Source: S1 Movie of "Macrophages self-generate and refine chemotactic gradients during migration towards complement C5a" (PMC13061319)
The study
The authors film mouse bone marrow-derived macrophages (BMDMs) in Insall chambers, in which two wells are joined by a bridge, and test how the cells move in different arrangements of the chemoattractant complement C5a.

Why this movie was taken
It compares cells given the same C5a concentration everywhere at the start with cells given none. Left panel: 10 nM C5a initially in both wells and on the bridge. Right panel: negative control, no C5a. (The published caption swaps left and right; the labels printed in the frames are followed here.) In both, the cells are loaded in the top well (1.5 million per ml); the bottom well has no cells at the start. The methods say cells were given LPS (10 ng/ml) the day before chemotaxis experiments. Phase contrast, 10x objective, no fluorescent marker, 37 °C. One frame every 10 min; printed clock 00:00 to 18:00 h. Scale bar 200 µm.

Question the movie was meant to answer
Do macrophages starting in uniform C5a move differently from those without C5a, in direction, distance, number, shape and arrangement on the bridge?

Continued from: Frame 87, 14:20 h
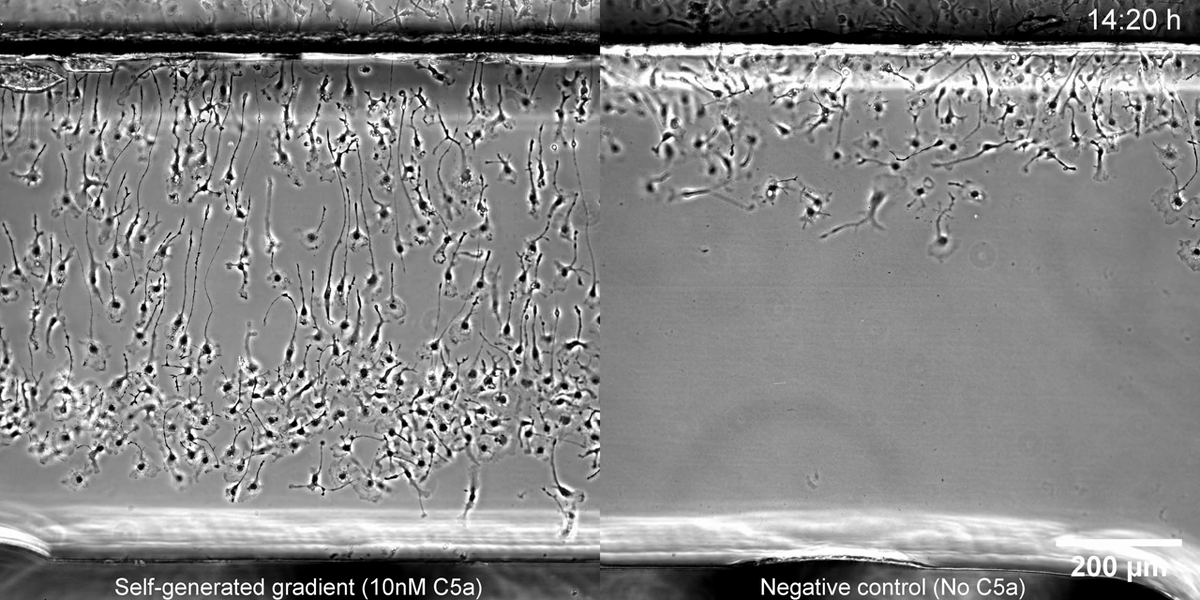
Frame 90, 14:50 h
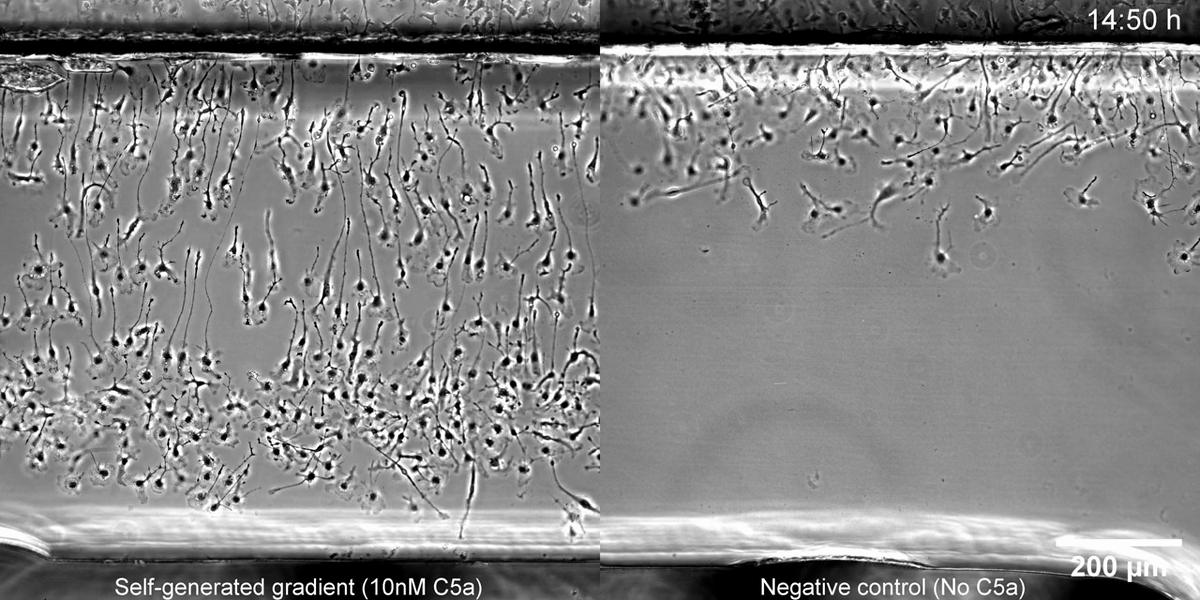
The C5a-exposed macrophages still edge toward the far well while faster followers pile into their rear. Over 30 min the front gains about 20 to 30 µm, close to the 40 µm/h it has averaged since 11:10 h, but the rear edge hardly moves because arrivals settle there, so the band lengthens. One follower covers about 60 µm and stops only on joining the rear. A general loss of motility therefore cannot explain why the crest is slower than before. Cells at the crest probably read a blunted gradient, because the far well is a large reservoir that resupplies C5a, though crowding and the well's edge could also hold them back.

Other followers reach the rear at 30 to 50 µm/h, and one trails a hairpin tail, having turned back outward, so a cue still seems to exist behind the crest. At the edge, two cells stretch farther outward, but neither clearly crosses.

In the control, several scattered cells drift out by 25 to 35 µm, the farthest reaching about 330 µm, still without forming a band.

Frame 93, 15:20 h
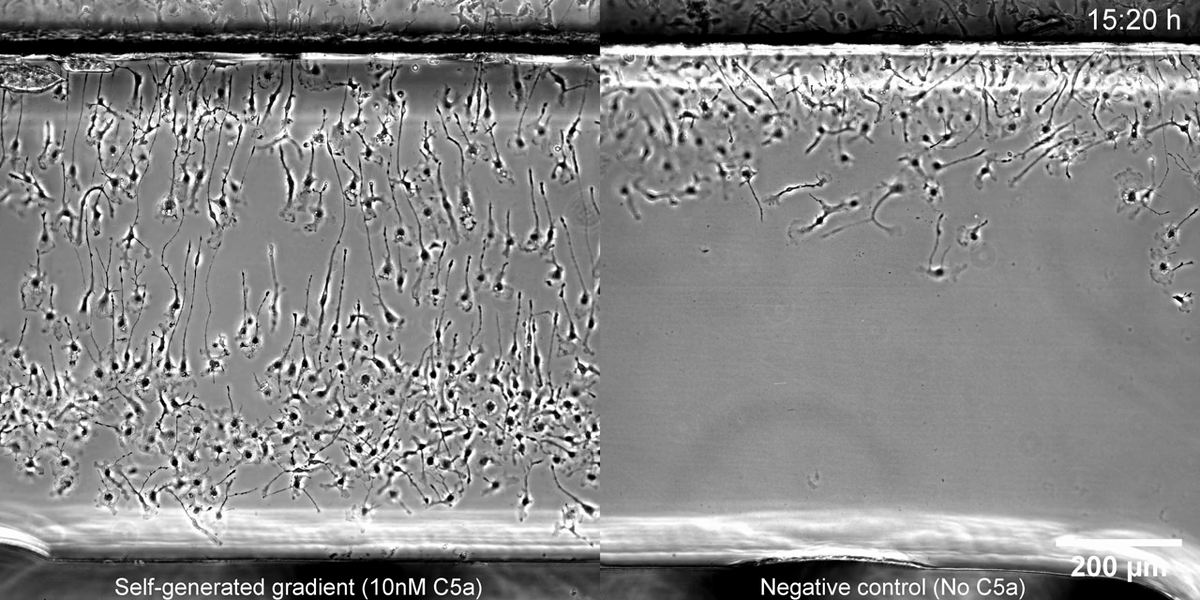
The C5a-exposed macrophages remain held up at the far well while the queue behind them deepens. The crest gains only about 10 to 20 µm in 30 min and its rear edge about 10 µm. One macrophage reaches farther onto the well's edge, but the longest process there is pulled back, so the probing still yields no clear crossing.

Behind the crest, cells respond very unequally. A small compact cell runs outward about 150 µm, roughly 300 µm/h, then slows as it meets a stalled long-tailed cell at the rear. Its size suggests it may not be a typical macrophage. A branched follower straightens and gains about 50 µm, while its neighbours gain 10 to 20 µm and one splits its front in two. A usable but shallow cue probably persists, with contact or blunted sensing stopping arrivals.

In the control, the farthest cell lies near 390 µm, though it may have entered from the side. Others stretch sideways, without a shared heading.

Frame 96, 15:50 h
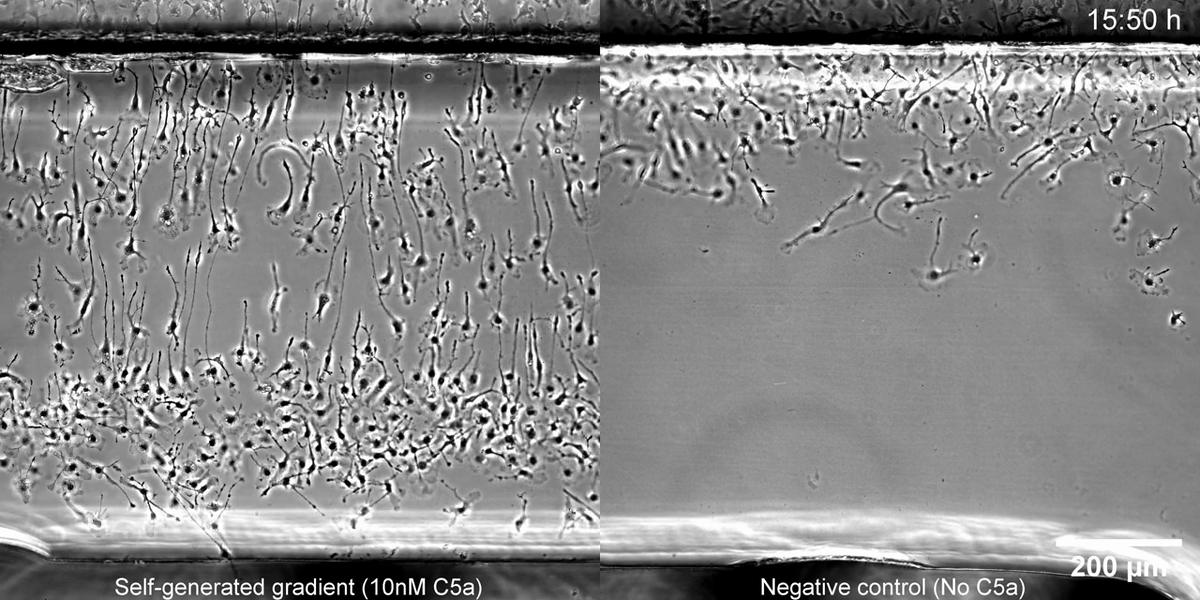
The first C5a-exposed macrophage is now starting over the drop-off into the far well, although the crowded crest behind it barely moves. Its front passes the lip by about 15:40 h, and by 15:50 h its body lies on the lip with a thin front hanging into the well and a long tail still reaching back across the slope; the body advances at roughly 70 µm/h. Several other leaders advance 20 to 40 µm while the dense front gains only about 5 µm. An outward cue therefore probably remains readable at the edge, and the edge is no absolute barrier, though chance probing could also carry a single cell over.

Behind the crest, one follower retracts well over 50 µm of tail while its body gains only about 30 µm, so tail attachment is not its only brake. Nearer the start, an out-of-focus cell curls round and extends some 60 µm outward; another splits its front, then straightens without net gain. Guidance there seems weak but present.

In the control, a small compact cell near 415 µm moves mainly sideways, while an elongated neighbour extends obliquely.

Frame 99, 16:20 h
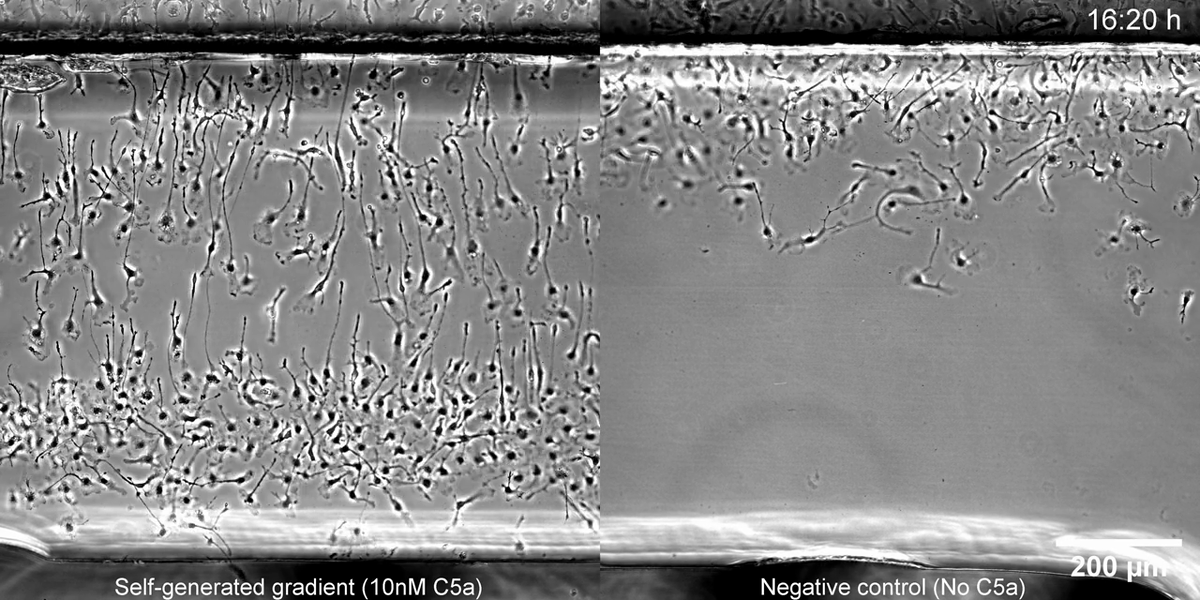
The C5a-exposed macrophages now reach the far well: the first one slides its body over the lip at about 16:00 to 16:10 h and by 16:20 h lies beyond it, its tail let go of the slope. It probably followed C5a outward, since the far well should hold the most, and the edge did not stop it. A second, rounder macrophage follows down the slope, its body 20 to 25 µm from the lip. The crest as a whole gains only about 15 µm, so crossing is still the act of single cells.

Followers meanwhile crawl into the thinner zone at the crest's rear. Several cover about 30 to 50 µm in 30 min, with broad lamellae outward and tails toward the start, so a readable cue probably still reaches them, although crowding and inherited polarity could also keep them on course. Polarity alone does not guarantee advance: one follower packed with bright, vesicle-like granules keeps a broad front and a tail yet gains under 10 µm, and nearer the start another swings its lamella sideways.

In the control, one edge cell extends outward about 45 µm, but the farthest compact cell slips sideways and slightly back, and no band forms.

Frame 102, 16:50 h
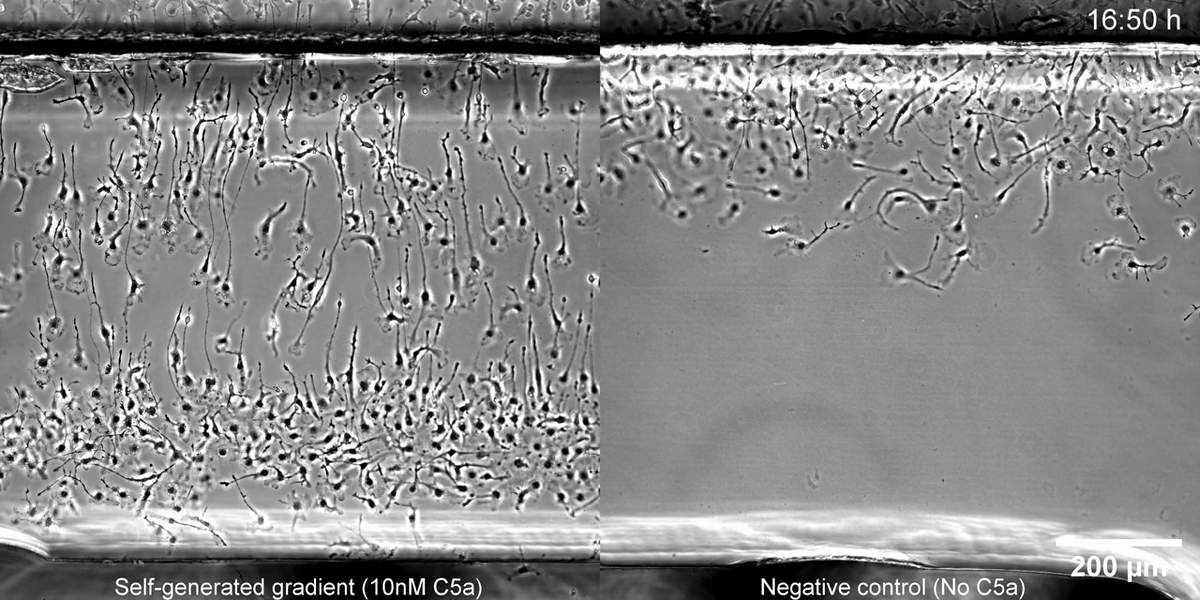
A second C5a-exposed macrophage crosses into the far well, while the crest behind stays almost stationary and keeps filling from the rear. Its rounded body comes to the lip at 16:30 h, is astride it at 16:40 h and by 16:50 h lies in the well, with processes spreading to either side and a thin strand still on the lip. Its advance, about 70 µm/h from 16:00 h, equals the wave's best pace, so cells at this edge are not short of motility. The first cell to cross fades out of focus, as it would on descending deeper.

Behind the crest several cells cover 40 to 70 µm in 30 min, and one long-tailed cell pushes its front about 70 µm. The fastest is an out-of-focus cell, probably on the opposite surface, which runs about 90 µm outward with a tail behind. A shared heading across surfaces fits a dissolved cue still reaching followers, but the unequal speeds imply that adhesion, tail release or cell state sets the pace. The granule-filled macrophage remains nearly stalled.

In the control, some edge cells creep outward by up to 30 µm, while an advanced cell arches sideways and falls back about 35 µm. Motility persists without shared direction.

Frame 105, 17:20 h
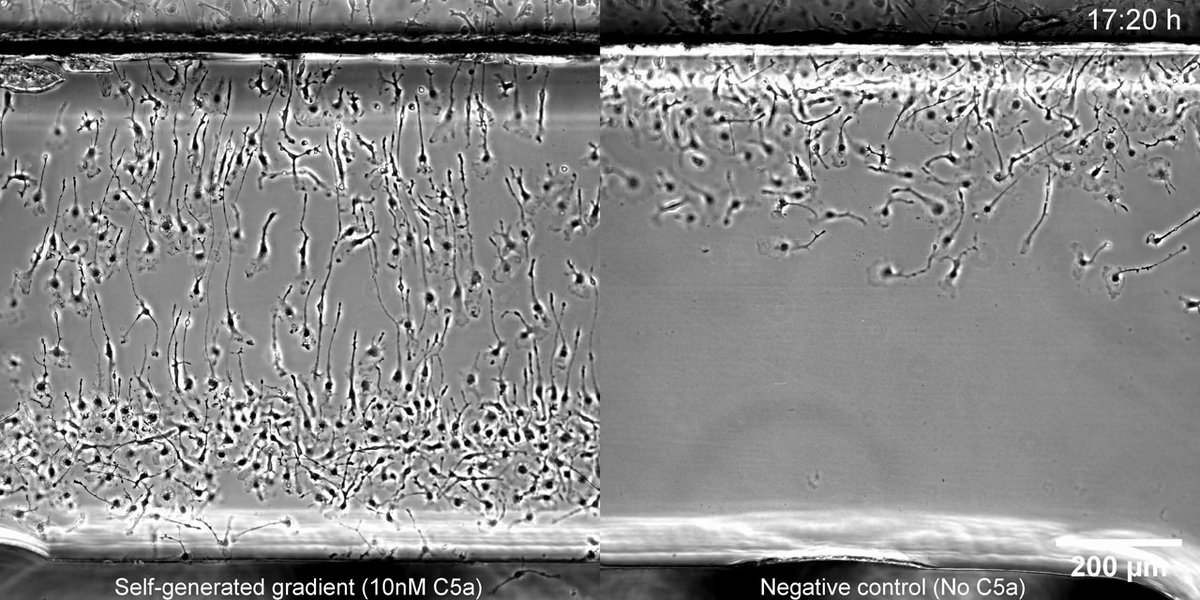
The C5a-exposed macrophages are still piling up behind a slow crest: its front gains only about 10 µm, and several followers cover about 30 to 50 µm outward in 30 min.

One long-tailed follower shows how they steer. It first swings its front sideways, bends it back outward, then splits it into two prongs of similar length, gaining only about 40 µm. Rival protrusions probably compete there, and a shallow cue may not let either win quickly. The granule-filled macrophage stays put, and near the start another remains stretched sideways, so the response is still uneven.

In the far well, the second macrophage to cross lengthens two processes in opposite directions along the well's margin while its body moves only about 10 µm. Having left the bridge it seems to lose a single front, as it might where C5a is high and nearly even. On the slope above, another body reaches the lip by 17:20 h, so cells keep arriving there one by one.

In the control, one long cell extends outward about 35 µm while others turn or stretch sideways, and a long-tailed cell enters from the side. Polarised cells are present, but no common heading emerges.

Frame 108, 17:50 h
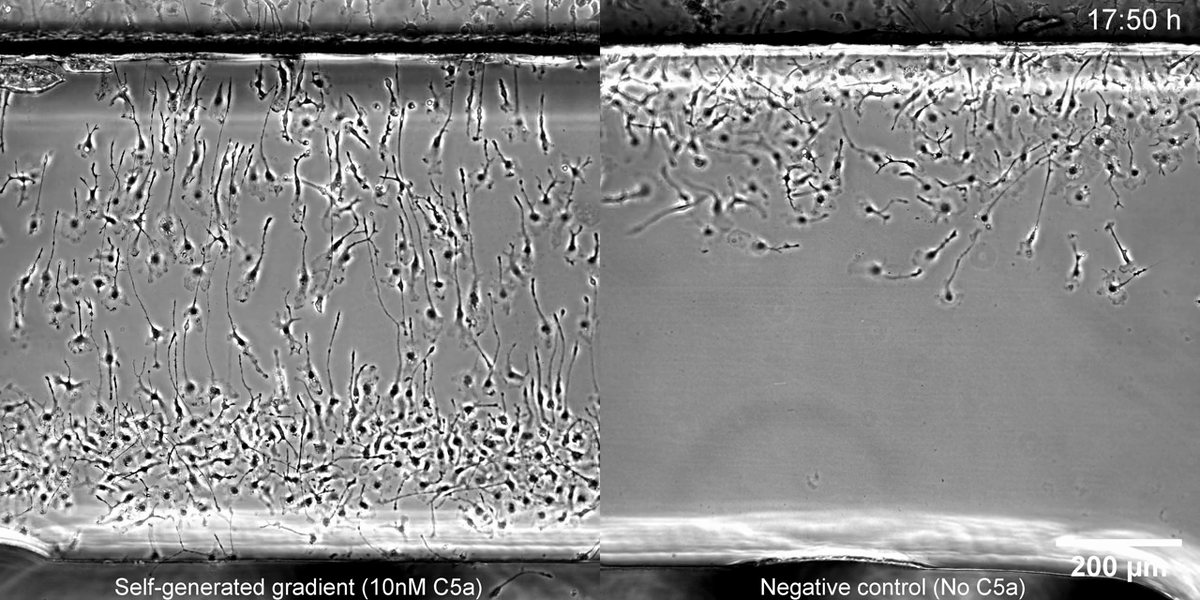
The C5a-exposed macrophages are gathering at the brink of the far well while the crest behind them shifts by no more than about 10 µm. By 17:50 h several bodies sit on or just above the lip, some with branched tails spread over the slope, but none of these has yet gone over. The macrophage already in the well resolves its two opposing processes: it becomes a single long cell and crawls about 45 µm obliquely away from the bridge. Nothing here shows whether it still follows C5a.

Behind the crest several followers crawl 35 to 65 µm outward. The two-pronged follower has now made its choice: one prong lengthens while the other shrinks back and is gone by 17:50 h, and the body follows the survivor about 35 µm outward. That supports competition between protrusions, probably for a limited supply of actin machinery and polarity signals, with a shallow cue or chance tipping the balance. The granule-filled macrophage stays put.

In the control, the long-tailed newcomer folds up, retracts its tail and moves about 50 µm sideways, ending stretched beside a neighbour. Cells there repolarise readily, but without a shared heading.

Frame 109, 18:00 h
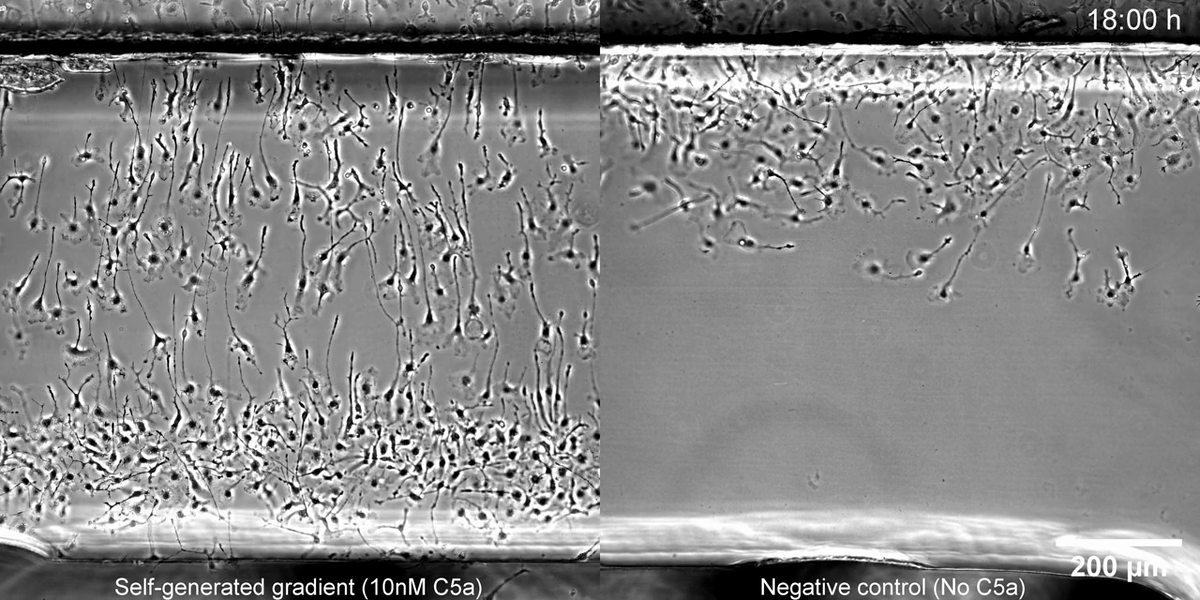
The C5a-exposed macrophages end the recording as a crowded, nearly stationary crest at the far well, with single cells going over its brink and followers still crawling outward behind. In these last 10 min one of the bodies waiting on the lip slips just below it, its tail still on the slope, so a third crossing has probably begun; the earlier one is leaving the field deeper in the well. Most followers gain only about 5 to 15 µm, but one branched cell's body surges roughly 35 µm into a front that advances less, leaving its forked rear stretched toward the start. Body and front therefore move in separate steps, probably as contraction pulls the nucleus forward after protrusion.

In the control, one elongated cell shortens and draws its body up against its neighbour, while the farthest cells hold near 380 µm.

Over 18 h, C5a clearly added recruitment, shared heading and a coherent wave. That fits a self-generated gradient, but C5a was never seen. The crest's near-halt could reflect resupply from the far well or crowding; the edge may slow cells, but it does not stop them all.

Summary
Macrophages given uniform C5a probably make their own guidance: cells crowded in the loaded well remove C5a, leaving more on the open bridge, and crawl toward it. Both bridges begin essentially bare (00:00 h), and the first cells enter both at about 01:10 h. With C5a, recruitment is already greater by 03:30 h, and by 05:50 h roughly 80 cells form a band with a common outward heading. The band travels at a steady 70 to 75 µm/h from about 04:40 to 10:10 h and separates from the well by 08:10 h, staying dense, as a sink that moves with its cells should. Long-tailed followers keep arriving behind it, so some cue probably persists there. In another movie of this study 100 nM C5a gives a later, slower, dense band, as expected if cells must first clear the attractant (PMC7066204).

The crest then slows gradually, to about 40 µm/h between 11:10 and 14:50 h and about 15 µm/h afterwards, as it nears the far well. Single macrophages go over the drop-off at about 16:00 and 16:40 h, and a third starts at 18:00 h, while the crest itself ends crowded and nearly stationary. Resupply of C5a from that well, crowding or the edge could each slow it. Without C5a, cells spread slowly and turn in mixed directions, and no band forms.

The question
Yes: macrophages starting in uniform C5a move differently in every respect asked. By 11:10 h about 190 are on the bridge, with a dense front about 535 µm out, mostly outward-pointing cells with trailing tails, and a crowded crest ahead of sparser followers. The control has perhaps 65 cells, mostly near its edge. By 18:00 h the C5a crest is at the far well, with about 270 cells on the bridge and a few beyond it; the control has about 135, most in the nearer bridge, the farthest near 380 µm, with mixed headings and no crest. Beyond the first 100 µm, cells in the two panels crawl at similar speeds (about 45 to 60 µm/h frame to frame) late in the movie, but C5a followers drift outward at 30 to 45 µm/h and control cells at 5 to 15, so C5a changes direction more than speed.

The movie answers this comparison clearly (11:10, 13:40 and 18:00 h), though it shows one chamber per condition. It answers the mechanism only partly, because C5a and its removal are unseen.

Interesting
1. The crest slows well before the far well and nearly halts there, while followers still crawl and single cells cross (11:10 to 18:00 h). The slowing is clear; its cause is not. The edge is no absolute barrier: two cells crossed here, and in another 10 nM chamber of this study many did. Resupplied C5a could blunt sensing, or crowding could block cells. Imaging labelled C5a, lengthening the bridge, or lowering C5a in the far well alone would separate these.

2. Followers keep heading outward behind the crest, at unequal speeds, whereas in other self-generated gradients cells behind the wave lose direction (PMC4794234). I am confident of the heading and unsure of the cue: incomplete C5a depletion, signals from crest cells or inherited polarity. Adding a C5aR1 blocker after the wave has passed, or mixing in C5aR1-deficient cells, would test this.

3. Several early leaders ran ahead, then stalled or turned back (about 06:40 and 09:30 h), and a later one reached the far drop-off and retreated (13:30 to 14:00 h). They may leave the readable gradient, but control cells also make fast runs and reversals (about 03:00 and 12:00 to 13:10 h), so chance turning is a serious alternative. Tracking many leaders with a receptor-activity or Gi-signalling reporter, at several C5a concentrations, would show whether stalling follows receptor saturation.

